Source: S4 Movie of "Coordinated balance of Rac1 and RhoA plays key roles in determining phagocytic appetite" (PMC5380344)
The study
The authors use L/Stab-2 cells, L cells stably expressing the phosphatidylserine receptor stabilin-2, as phagocytes. They follow Rac1 and RhoA activity with FRET biosensors while the cells meet apoptotic cells or other targets, and test what RhoA and its effector Rho kinase do in engulfment.

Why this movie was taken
It is the fresh (not apoptosis-induced) thymocyte condition, the comparison for cells given apoptotic thymocytes. One panel shows an L/Stab-2 cell transfected with a membrane-targeted RhoA biosensor (Raichu-RhoA/K-Ras-CT); mouse thymocytes are added in excess and are not described as labelled. Colour is the FRET/CFP ratio in intensity-modulated display, eight colours from red to blue (red conventionally high, meaning more active RhoA); brightness follows probe signal. Widefield imaging. The interval is not given for this movie (30 s for its apoptotic counterpart); many frames in the file are repeats. No clock or scale bar is visible in the frames supplied, and the moment of addition is not marked.

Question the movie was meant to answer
Does RhoA activity in the phagocyte change after fresh thymocytes are added, and if so, when and where?

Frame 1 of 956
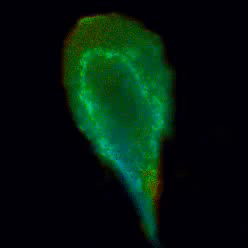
An L/Stab-2 cell, a fibroblast turned phagocyte by stabilin-2, is being watched for RhoA activity. Stabilin-2 binds phosphatidylserine, which healthy thymocytes keep mostly on the inner leaflet, so fresh thymocytes should engage it little and test whether cell contact alone alters RhoA. In other phagocytes, Rac1 drives the actin protrusions that wrap a target, while RhoA acts through Rho kinase and myosin II to raise contractility and often opposes uptake. The K-Ras tail holds the sensor on membranes, where its FRET reports the local balance between RhoA activators (GEFs) and inactivators (GAPs).

The cell is spread and elongated, with a broad end and a tapering tail, as in a polarised fibroblast, though one frame cannot show migration. Sensor signal concentrates in a granular ring around a dim oval, probably endomembrane around the nucleus. RhoA activity looks low to intermediate over most of the cell, somewhat higher toward the broad end and in a patch at one side of the tail base, and lowest along the tail's opposite side. The high-ratio rim along thin edges may reflect weak signal or channel misalignment. No thymocyte can be recognised, but unlabelled ones would be invisible here, so I treat this only as a provisional baseline.

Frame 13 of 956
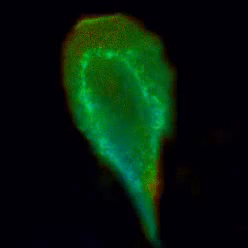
RhoA activity already reads higher across almost the whole phagocyte than in the first image, so the cell is leaving its starting level rather than flickering around it. The ratio climbs together over the broad end, the flank beside the nucleus, the nuclear region and the tail, while the tail keeps its asymmetry, high in the patch at one side of its base and low along the other. Because that asymmetry persists, a stable local bias in RhoA regulation is more plausible than noise, although cell thickness or channel offset could also produce it. A cell-wide shift toward GEF activity could cause the rise. However, it is spread out rather than focused as a contact site would be, it includes the dim nuclear region, where a membrane sensor has little signal, and sensor brightness rises with it, so settling background or optics is a serious alternative.

The outline and tail barely move, so the cell shows no contraction or engulfing protrusion. The margin of the broad end does sharpen into a thin, continuous line, probably membrane folding into a small ruffle, which needs no thymocyte. Small shifts in the granular ring fit ordinary endomembrane movement. With no contact visible, the rise cannot be tied to thymocytes.

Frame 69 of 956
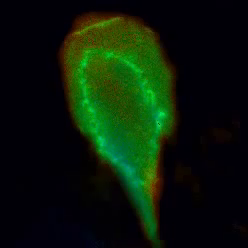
RhoA activity in the phagocyte appears to rise slowly almost everywhere, rather than switching on at one site. The ratio climbs in small steps over the broad end and both flanks, and the low-activity zones beside the nucleus and along the tail shrink, though the tail's asymmetry survives. A modest global shift toward GEF activity could do this, but the dim nuclear region climbs too, so CFP bleaching or changing background remains a serious alternative.

The line at the broad end is now better supported as a ruffle: it separates from the margin and moves inward, leaving a dim, thin sheet in front. Actin retrograde flow probably carries the fold back while the edge stays extended. The ruffle has no distinct RhoA peak, and the high ratio in the sheet beyond it is unreliable where signal is weak.

The perinuclear ring becomes more beaded, with a bright cluster on one flank, probably endomembrane regrouping. The cell neither contracts nor forms a recognisable phagocytic cup.

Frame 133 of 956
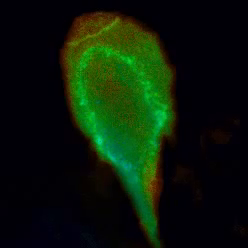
The phagocyte keeps remodelling its broad end while RhoA activity stays near its recent level. The slow general rise I described has largely levelled off: ratio changes over the body are no larger than the flicker between neighbouring frames, and the low zone along one side of the tail base is no longer shrinking. That argues against a building RhoA response. The high side of the tail base also persists, so the asymmetry looks like a resting feature.

The ruffle swings inward, one end nearly fixed near the margin while the other travels back, and it fades as it goes. Retrograde actin flow is probably faster on that side, and the fold is flattening. The thin sheet in front widens because the fold retreats, not because the edge advances; its high ratio still coincides with weak signal.

The bright perinuclear cluster broadens toward the flank, probably endomembrane redistributing. Faint patches outside the cell cannot be identified as thymocytes, and no cup or contraction appears.

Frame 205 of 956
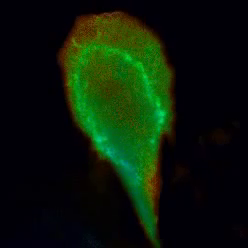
The phagocyte dismantles its ruffle without any matching change in RhoA activity. The fold first holds together, then breaks up fairly quickly: its middle blurs and thins, leaving a short spur near the flank margin and a patch farther in, both of which dwindle. The actin supporting the fold has probably depolymerised, letting the membrane flatten into the dorsal surface. A thin line now traces part of the front margin, perhaps the start of another fold. Such turnover fits ordinary ruffling, with no target visible.

The ratio edges up around the former ruffle, but the signal there is dim, so thinning of the sheet could explain it. Elsewhere RhoA activity stays level, and the tail base keeps its high and low sides.

The perinuclear ring becomes narrower and smoother along one flank, and its bright cluster tightens, probably as endomembrane packs closer to the nucleus. The cell body neither contracts nor forms a cup, so no RhoA response to thymocytes is evident yet.

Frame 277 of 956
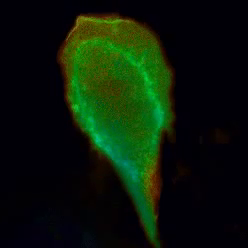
The phagocyte builds a second ruffle at its broad end, confirming that the faint line noted earlier was a new fold, while RhoA activity stays near its resting pattern. The fold starts as a small thickening midway along the front margin, lengthens sideways, then rounds the corner onto the adjoining flank as the last traces of the old ruffle vanish. Its middle now sits slightly behind a dim rim, so retrograde flow is probably beginning to carry it inward. Rac-driven actin assembly commonly produces such folds, but this sensor cannot show Rac1.

The ruffle reads intermediate rather than high for RhoA. The high ratio at the front corner softens as signal there strengthens, which supports weak signal as part of its cause. The tail base keeps its asymmetry.

The perinuclear ring bows toward the flank below the ruffle, where a small bright spot appears late, possibly a vesicle or membrane fold. One spot without a cup or local RhoA rise is not evidence of a thymocyte contact.

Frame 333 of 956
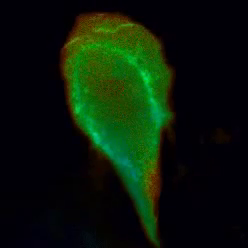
The phagocyte carries its second ruffle inward, with no RhoA change to match. The fold detaches from the front margin and breaks into two pieces, one behind the front and a shorter arc near the flank corner. The front piece travels slowly at first, then faster, becoming kinked and tilted. Uneven retrograde actin flow probably does this, as I suggested for the first ruffle, and repetition makes cyclic, spontaneous ruffling more likely than a response to a target. The front edge holds or creeps slightly forward, while the small bulge on the flank below the corner flattens.

RhoA still reads intermediate along the fold. The ratio rises in the corner sheet as the fold leaves and signal dims, again pointing to weak signal. The tail base keeps its two sides.

The bright flank spot persists and merges with the perinuclear ring, so it is probably endomembrane. On the opposite flank, ring material extends toward a small marginal point at low-to-intermediate RhoA; no cup forms there.

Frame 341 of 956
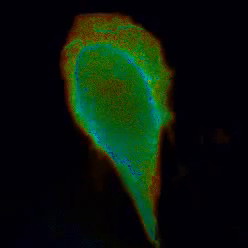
The ratio drops abruptly along the perinuclear ring and both ruffle pieces, but this is probably not RhoA switching off. The fall comes in a single step and follows sensor brightness: the brightest membranes drop most, with lowest-value speckles along the ring, while the dim broad-end sheet rises slightly and the nuclear region hardly changes. GAP-driven inactivation could lower RhoA within one sampling interval, but has no obvious reason to pick out endomembrane and ruffles together while sparing the membrane between them. Saturation of the FRET channel or another exposure fault fits better; membrane detail stays crisp, so loss of focus is unlikely. Adding thymocytes could disturb the optics, though nothing here confirms that addition occurred.

The phagocyte itself barely changes. The ruffle pieces stay almost in place, the flank below the corner becomes slightly more pointed, and the tail neither retracts nor loses its high side, although that patch shortens. I see no cup, contraction or recognisable thymocyte, so this one image should not be read as a RhoA response.

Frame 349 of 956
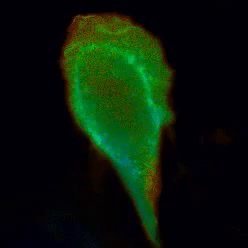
RhoA probably never switched off in this phagocyte: the apparent drop along the perinuclear ring and ruffles reverses by the next distinct image, with the ratio back to intermediate and the lowest-value speckles gone. The brightest membranes recover most, while the dim broad-end sheet slips back slightly and the nuclear region hardly changes, the mirror image of the fall. A real GAP-then-GEF pulse is possible but would have to track sensor brightness both ways, so a fault in a single exposure fits better.

The front ruffle now forms one continuous fold bowed toward the nucleus, probably because retrograde flow is fastest at its middle, and a faint line at the front corner may be a new fold. The high side of the tail base lengthens again. No cup, contraction or recognisable thymocyte appears.

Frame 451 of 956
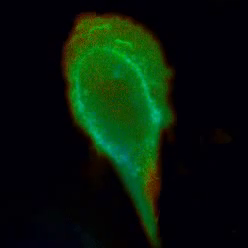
The phagocyte starts a third ruffle while its second collapses toward the nucleus, again with no RhoA rise to match. The faint line at the front corner was indeed a new fold: it brightens, lengthens, peels off the margin and moves inward as a straight band, then shortens. Meanwhile the older fold straightens, loses the end nearer that corner, and travels back until only a short, thick piece lies just ahead of the perinuclear ring. Actin retrograde flow probably carries both folds, with disassembly trimming them. The small arc near the flank fades out.

The ratio drops across the whole cell in one image midway through the interval, around frame 419, and is mostly back within two more. Because the nuclear region falls with the membranes and overall signal dips too, an exposure or background fault fits better than a RhoA pulse. Over the interval the ratio also slips slightly lower everywhere. It stays intermediate along both folds, and the front corner eases as the fold brightens there but does not climb back when it leaves. The high side of the tail base becomes more compact, but keeps its place.

The ring smooths where a bright bead disperses, while a small low-ratio patch sharpens just inside it, probably endomembrane over the nucleus. Repeated ruffling without a cup favours spontaneous edge activity.

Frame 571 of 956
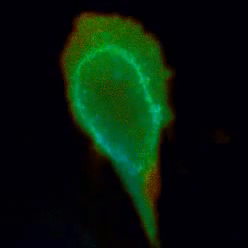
The phagocyte finishes clearing its second and third ruffles without an accompanying RhoA rise. The last piece of the second reaches the front of the perinuclear ring and is lost against it. The third travels back as a straight band, then gathers into a short, thick, briefly branched piece that spreads into a dim patch just ahead of the ring. Retrograde flow probably delivers both folds to the thicker cell body, where their actin disassembles. A faint fourth fold brightens at the front corner and fades without becoming a long ruffle.

RhoA activity reads slightly lower by the end over the broad end, ring and nuclear region together, continuing a slow slip. That could be a modest return of the GEF-GAP balance toward GAPs, but the nuclear region slips too, so sensor bleaching or background drift is as likely. The front corner hardly changes, and the tail base keeps its high and low sides. The front margin keeps its smooth arc, apart from a slight hollowing at the shoulder away from that corner. The ring brightens and closes across its front, probably endomembrane regrouping. No cup or recognisable thymocyte appears.

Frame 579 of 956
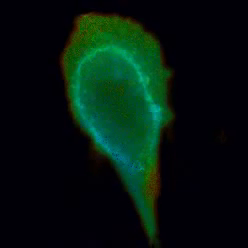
The phagocyte's RhoA ratio falls in a single step, but almost everywhere at once, so a shared cause is likelier than a local response to a thymocyte. The perinuclear ring, the broad end and the tail all shift lower, and lowest-value speckles appear along the flank that was already lowest. Unlike the earlier brief drop, which picked out the brightest membranes, this one includes the nuclear region, where a membrane sensor reports little RhoA. A cell-wide shift toward GAP activity could do this within one sampling interval. However, a change in background or exposure fits at least as well, since sensor brightness and the faint patches outside the cell also dim while membrane detail stays crisp. Whether the fall lasts will help separate these.

The resting asymmetry survives, with the high patch at the tail base weaker but in place. The front margin and flanks hold their positions, so nothing in the cell's shape suggests a matching change in contractility. The cell neither relaxes its outline nor forms a cup, and no thymocyte is recognisable.

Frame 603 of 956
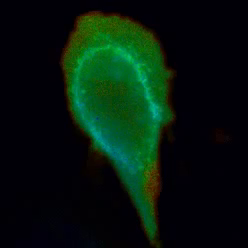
The phagocyte's RhoA ratio climbs back in small, uneven steps, but only part of the way: about half of the cell-wide fall is regained. The nuclear region and ring recover most, the broad end least, and the lowest-value speckles mostly disappear. The faint patches outside the cell return more fully, so a passing background or exposure disturbance explains much of the fall. What remains could be a modest lasting drop in GEF-GAP balance, or an offset left behind in the images; this movie cannot separate them. The high patch at the tail base regains strength within its old boundaries, so it restores the resting asymmetry rather than marking a new contact.

The perinuclear ring roughens on the flank toward the marginal points, where short strands and beads stand out, probably endomembrane spreading away from the nucleus. Inside the opposite flank a small bright spot persists, probably a vesicle, and a separate low-ratio speck appears late. The front margin stays extended without a new long ruffle, and no cup, contraction or recognisable thymocyte appears.

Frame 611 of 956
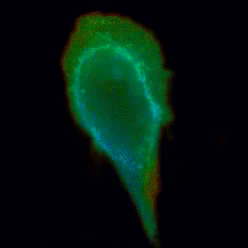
The phagocyte's RhoA ratio drops across the whole cell a second time, again in one step, from a level that had only partly recovered. The perinuclear ring, broad end, nuclear region and tail all shift lower, with lowest-value speckles along the already low flank at the tail base, and the faint patches outside the cell dim too. This closely repeats the earlier cell-wide fall, though it is smaller. A repeated pulse of GAP activity is conceivable, but would not explain dimming beyond the cell, so a recurring background or exposure disturbance gains support. Unlabelled thymocytes drifting through the light path might contribute, though none is recognisable.

The cell's shape gives no independent sign of changed contractility: the front margin, marginal points and tail hold their positions. The high patch at the tail base weakens but keeps its place, preserving the resting asymmetry. The low-ratio speck inside the flank is lost, while the bright spot near it, probably a vesicle, stays where it was. No cup forms.

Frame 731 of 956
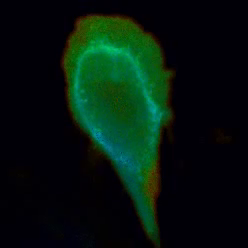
The phagocyte's RhoA ratio regains part of the second cell-wide fall early, then settles on a plateau below the level it held before either fall. The faint patches outside the cell strengthen again and the nuclear region rises with the membranes, so a passing background or exposure disturbance still fits better than a GEF-GAP pulse for the quick part. The part not regained is largest over the broad end, and a modest lasting decrease in RhoA activity is not excluded. The low zone at the tail base shrinks, but its high patch keeps its place.

The front margin gradually flattens and draws back slightly, and the shoulder on the side of the marginal points hollows into a shallow notch. Local edge retraction between adhesions could do this, and no RhoA peak appears there. The cell's footprint shrinks slightly over the interval.

The perinuclear ring thickens at the front with short outward strands, while its flank toward the marginal points smooths after a thin strand briefly extends toward the margin and fades, probably endomembrane or a fold. The bright spot inside the opposite flank persists, and smaller ones appear near it, probably vesicles. No cup or recognisable thymocyte appears.

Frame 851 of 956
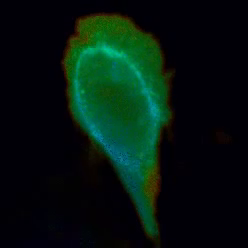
The phagocyte reshapes its edges slightly, with no RhoA rise to match. Late in the interval the flank beside the front corner draws in and forms a deepening notch, while the front margin next to it creeps outward. Local retraction between adhesions could do this, as at the opposite shoulder, which remains angular. The high ratio beside the notch was there before it formed and lies in dim sheet, so weak signal again limits its meaning.

The tail's thicker end also withdraws a little toward the body, leaving a faint strand, possibly a retraction fibre. In migrating fibroblasts, RhoA-driven myosin often powers rear retraction, but the ratio does not rise at this tip, and the high patch at the tail base holds its place.

Elsewhere the ratio slips slightly lower, including over the nucleus, which suggests background drift. The perinuclear ring thins and smooths in front, and one of the paired flank spots fades. No cup or recognisable thymocyte appears.

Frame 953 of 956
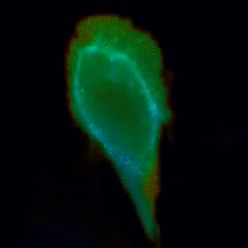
The phagocyte ends the movie still remodelling its edges, with RhoA keeping its regional pattern. The flank bulge behind the front-corner notch gradually withdraws, so the notch smooths out mainly because its rear side retracts. The front margin also slips back slightly, while the opposite shoulder stays notched, so the cell's footprint shrinks a little more. Adhesion turnover and local actin disassembly could do this without a RhoA change, and no lasting one appears at these edges. The bright front of the perinuclear ring separates late into two offset pieces, after short strands and specks appear ahead of it, probably endomembrane regrouping. The tail base keeps its high and low sides.

Across the movie, no sustained, localised RhoA change, cup or engulfment appears. The cell-wide ratio does change: it rises at the start, holds, and declines, and the two late falls only partly recover, leaving it about as low as at the start. Background follows much of this, so it is weak evidence for a RhoA response, but also no proof of a flat one. The lack of engulfment fits fresh thymocytes exposing little phosphatidylserine for stabilin-2 to bind. But neither addition nor contact is visible, so one cell cannot prove that thymocytes were met and ignored.

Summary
Stabilin-2 lets this fibroblast bind exposed phosphatidylserine, which healthy thymocytes mostly keep hidden. The sensor reports the balance of GEFs and GAPs acting on membrane RhoA. Only frame numbers give timing; a new image comes about every 8 frames.

RhoA reads low to intermediate over most of the phagocyte, with a high patch on one side of the tail base and a low flank opposite throughout. The whole-cell ratio rises from frame 1 to about 61, holds until about 333, then declines slowly. It also falls in single steps at frames 341, 419, 579 and 611. The first fall reverses fully and the second mostly. The last two recover only in part, so the ratio ends about as low as at frame 1, or slightly lower. The fall at 341 follows sensor brightness, while the later ones include the nuclear region and at 579 and 611 the background dims too; exposure or background changes probably explain most of them. Membrane detail stays crisp, so defocus is unlikely.

The broad end makes three main ruffles that travel inward between frames 13 and 571, probably on retrograde actin flow. Later its edges hollow and retract, and the cell's footprint ends roughly a tenth below its early maximum. No cup or engulfment appears.

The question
This movie answers the question only partly. I see no sustained, localised RhoA change: neither ruffles nor notches carry a clear RhoA peak. In the companion movie of the same sensor with damaged red cells (S8), local peaks at targets are obvious, and nothing like them appears here.

The whole-cell ratio is not flat, however. It rises early and falls later, and the apoptotic-thymocyte movie (S3) also shows a cell-wide rise over about its first 60 to 100 frames and a later fall. So the early rise is not clearly specific to apoptotic cells. Here it includes the dim nuclear region, and faint signal outside the cell strengthens early and later fades, so background may cause much of it; a modest global RhoA change is not excluded. The colour scales may differ between movies, so their sizes cannot be compared. Because neither thymocyte addition nor contact is visible, no change can be timed against them.

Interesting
The tail base keeps a sharp division between high and low RhoA from frame 1 to 953. Local GEF or GAP anchoring could set rear contractility there. I am confident that the ratio asymmetry persists, less so that it is RhoA, since thickness or channel offset could mimic it; dividing weak signals is known to create false ratio gradients at thin edges (PMC8418531). Channel-registered confocal imaging with an unresponsive sensor would test this.

The broad end ruffles repeatedly until about frame 571, then forms no further long ruffle, while the flanks slowly draw in. Rac-driven assembly may have declined, or light may have stressed the cell. The pattern is fairly clear, its cause unknown. Actin and Rac1 imaging at lower light, with and without thymocytes, would separate these.

About half of the fall at frame 579 and part of that at 611 are never regained, though the patches outside the cell return more fully. This could be a small lasting loss of RhoA activity or an image offset. I am sure of the incomplete recovery, not of its cause. The raw CFP and FRET channels, with an unresponsive sensor in a neighbouring cell, would decide.

